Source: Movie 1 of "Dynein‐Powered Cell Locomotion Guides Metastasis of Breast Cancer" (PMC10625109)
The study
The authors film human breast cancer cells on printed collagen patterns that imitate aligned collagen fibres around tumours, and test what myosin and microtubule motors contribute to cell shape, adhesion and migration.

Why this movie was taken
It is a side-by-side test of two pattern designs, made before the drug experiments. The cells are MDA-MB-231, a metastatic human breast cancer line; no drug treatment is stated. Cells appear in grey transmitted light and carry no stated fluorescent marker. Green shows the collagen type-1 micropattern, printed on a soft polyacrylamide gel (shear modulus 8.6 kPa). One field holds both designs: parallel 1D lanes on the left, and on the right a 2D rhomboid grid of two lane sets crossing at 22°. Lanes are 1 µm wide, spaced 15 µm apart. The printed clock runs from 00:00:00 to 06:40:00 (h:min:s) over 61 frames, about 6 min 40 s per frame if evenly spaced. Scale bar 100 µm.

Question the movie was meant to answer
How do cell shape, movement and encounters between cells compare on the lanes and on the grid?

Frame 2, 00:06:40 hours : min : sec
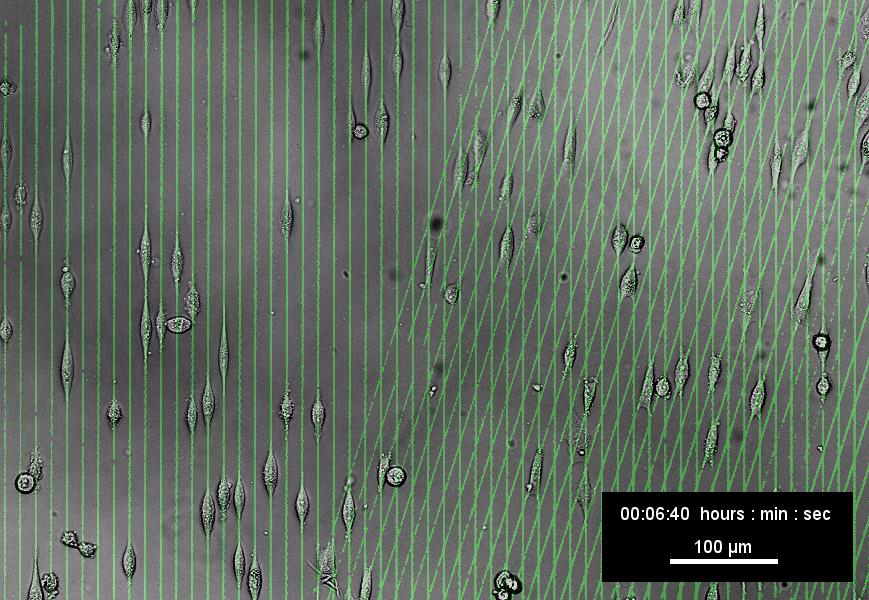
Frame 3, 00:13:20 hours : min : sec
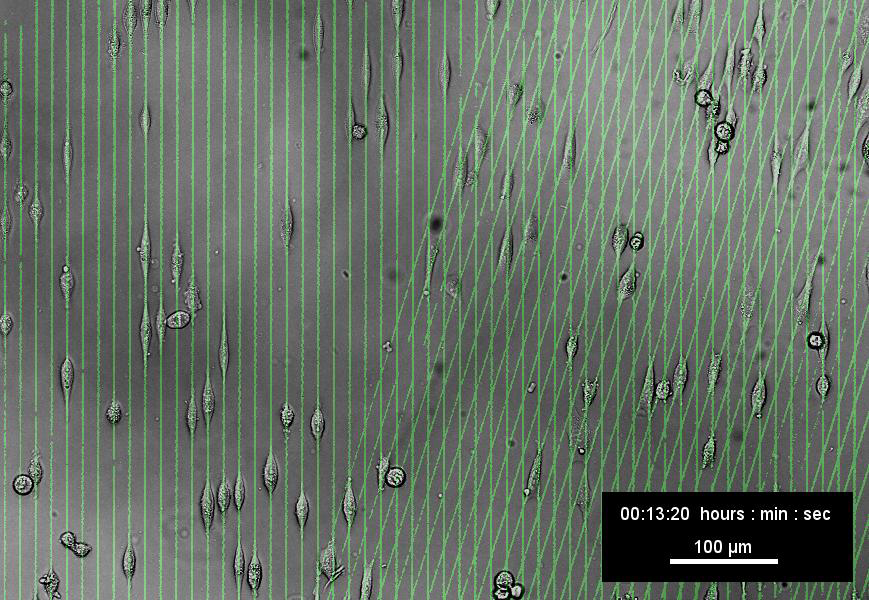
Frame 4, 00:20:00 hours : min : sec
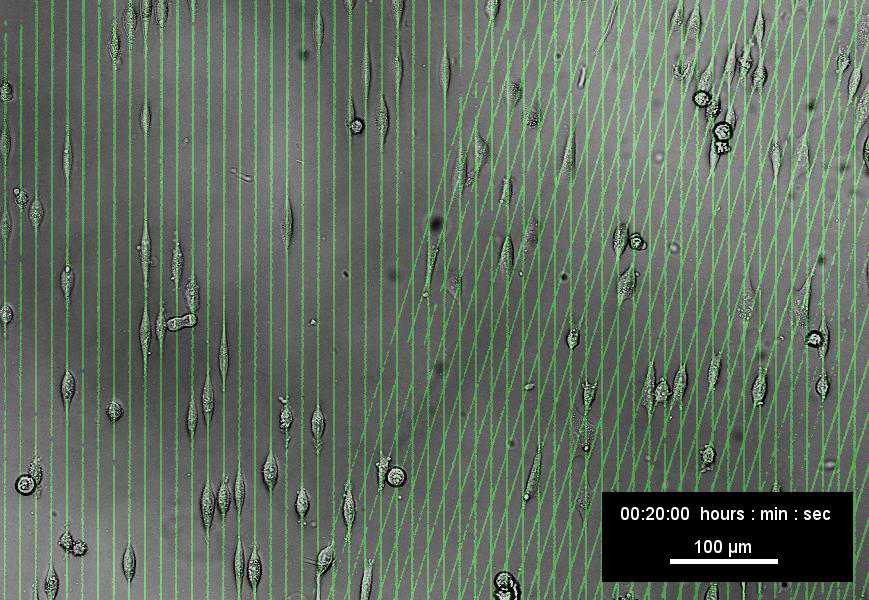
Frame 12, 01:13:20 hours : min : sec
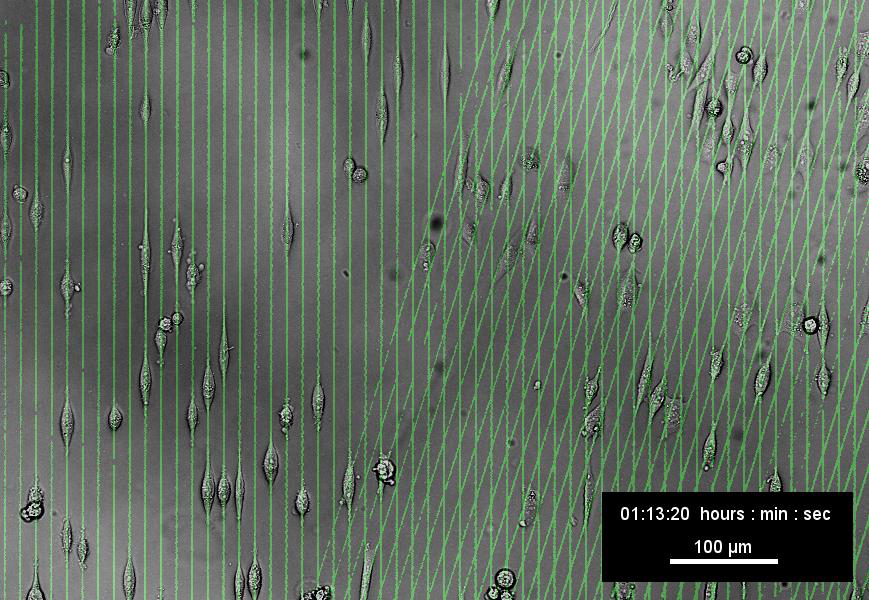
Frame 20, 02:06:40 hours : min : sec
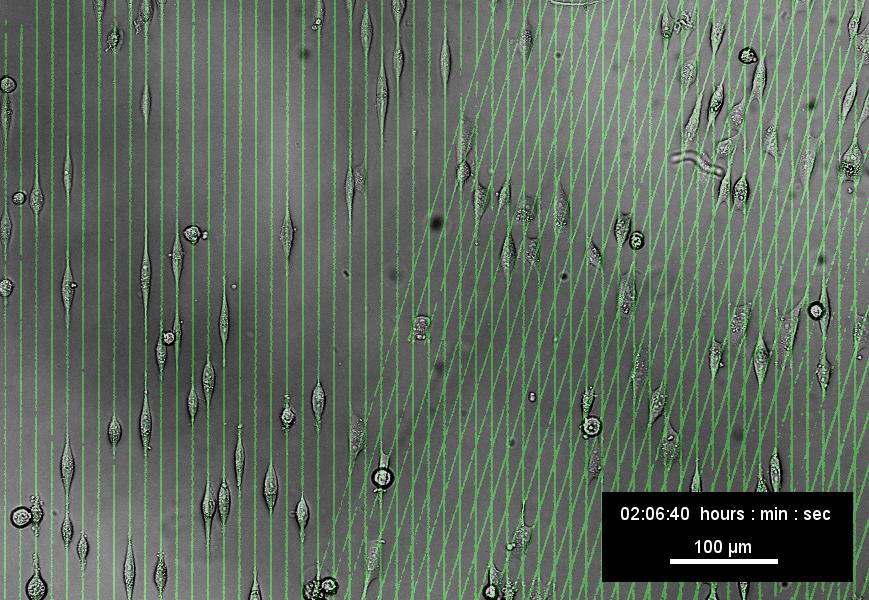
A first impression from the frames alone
Division may be how lane cells change tracks. Seen: several lane divisions cleave obliquely or across the lines, and at least two pairs (00:06 and 04:40) spread as spindles on adjacent lanes. The 00:20 daughters also lie over neighbouring lines. I see no convincing case of an interphase spindle hopping a 15 µm gap. A rounded cell is about as wide as the lane spacing, so a transverse pair can reach two lines. Inference: crosswise cleavage plus swivelling of weakly held daughters spreads a lineage sideways although migration is one-dimensional.

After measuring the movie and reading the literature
Rounded-up cells sometimes land on neighbouring tracks
On narrow parallel collagen tracks in one movie, two of six dividing breast cancer cells that could be followed put one daughter on the next track, the other four did not lastingly do so, and one rounded cell that was not seen to divide also changed track, so division is one way to change track but not the only one.

First, the limits: lane spacing was not varied, nothing reports adhesion or DNA, and only one movie has lanes. The cause of lane switching is therefore untested.

MDA-MB-231 cells on 1 µm collagen lanes 15 µm apart are spindles held to one lane. The first reader proposed that division is how they change lane. I followed the clear divisions on the lane side, then looked for lane changes without division.

The two named switches are real. A cell on lane x=82 cleaves about 68° from the lane axis at 00:06:40, and its daughters spread on lanes 67 and 82. A cell on lane 67 cleaves obliquely at 04:40; the pair swings parallel to the lane for three frames, then transverse, and settles on lanes 52 and 67.

The third suggested case does not hold. The 00:20 daughters reach over neighbouring lanes but recoil; one becomes a spindle on the mother's lane, the other stays a ball until it disappears against its sister at frame 24. Three further divisions kept both daughters on the mother's lane, one of them not fully spread by the end. Two late divisions were unresolved. So 2 of 6 followable divisions switched (2 of 4 where both daughters visibly re-spread). Most pairs made no lasting switch, which is the reader's own refuting condition, in a very small sample.

Lane kymographs cover about 40 traces per frame, roughly 270 trace-hours, away from the grid. I identified no hop by a spread spindle, but the automatic list missed one known switch. One rounded cell not seen to divide did switch: round for about 3.5 h on lane x=4, it moved to lane 20 at frames 27-32 and spread as one spindle. A second ball settled across lanes 350 and 366. At the grid edge a spread spindle widened across two lanes. Other rounded cells re-spread on their own lane.

My reading (inference, about 65%) is that rounding and weak attachment permit switching, and division is one way to get there. Against it: three switches in all, some rounded cells that stay, and a failed mitosis cannot be excluded for the non-dividing switcher. Movies 2 and 9 use crossed grids and cannot test it.

Figure S1, from this movie, plots tracks, speeds and angles without mentioning division; main Figures 1-8 were not opened. Short searches found no report of daughters choosing between tracks, but mitotic rounding freeing cells from confinement is known (PMC4696517, abstract only). A modest case.

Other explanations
1. Division is the particular or main route (first reader). For: 2 of 6 divisions against no identified hop by a spread spindle on the interior lanes in about 270 trace-hours. Against: 4 of 6 pairs made no lasting switch, and 1 rounded cell not seen to divide switched. About 0.25; too few events to compare rates.
2. The lane 4 to 20 cell was an arrested or slipped mitosis, which would return it to a division-related route. It stayed round about 3.5 h with no cleavage, against roughly 0.5-1.5 h in D3-D6. About 0.2 for that cell; untested. This would strengthen rival 1.
3. Spread cells cross by bridging. Seen at the grid edge, where diagonal collagen may guide it, not identified for spindles on interior lanes. About 0.1 as a main route on lanes.
4. Artefact of overlay or frame splicing. Against: continuous frame sequences and regular lanes. A 16-px registration shift in a check is one lane period, so I read it as an alias; fixed specks stay put in the frames viewed. Below 0.03.

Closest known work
PMC10625109 (source) is the only paper opened: same movie; reports migration, not daughter lane choice.
PMC4696517 (search abstract only): mitotic MDCK cells round up and push out of micropillar confinement, and both daughters return. Same: rounding frees a cell from its site. Differs: pillars, epithelium, no adhesive tracks.
PMC12193269 (abstract only): spindle orientation follows the long prometaphase axis. Differs: orientation, not where daughters settle.
PMC11062138 (abstract only): review of 1D lane migration; not read for division.
Recalled, not found by search: mitosis on suspended nanofibres; a lead only.
What might be left as new: daughters settling on a neighbouring adhesive lane (2 of 6). Three searches cannot establish absence.

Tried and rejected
Automatic blob detection merged neighbouring cells, so lane kymographs were used; their automatic list missed D1 and flags some breaks that are not births (e.g. x=287 f13, continuous). The 00:20 pair as a third switch: rejected. The worm-like object from frame 24 moves and flexes freely and persists to frame 61: probably debris, though its appearance as the D2 ball vanishes is unexplained. A blebbing cell that rounds on lane 193 and rides toward lane 177 was not counted, as it never re-spreads; it is further sideways movement without a seen division, against the reader's claim. Rounded cells at the top near frames 43-52 spread on their own lanes without dividing: rounding does not always cause switching, which counts against a simple form of my reading.

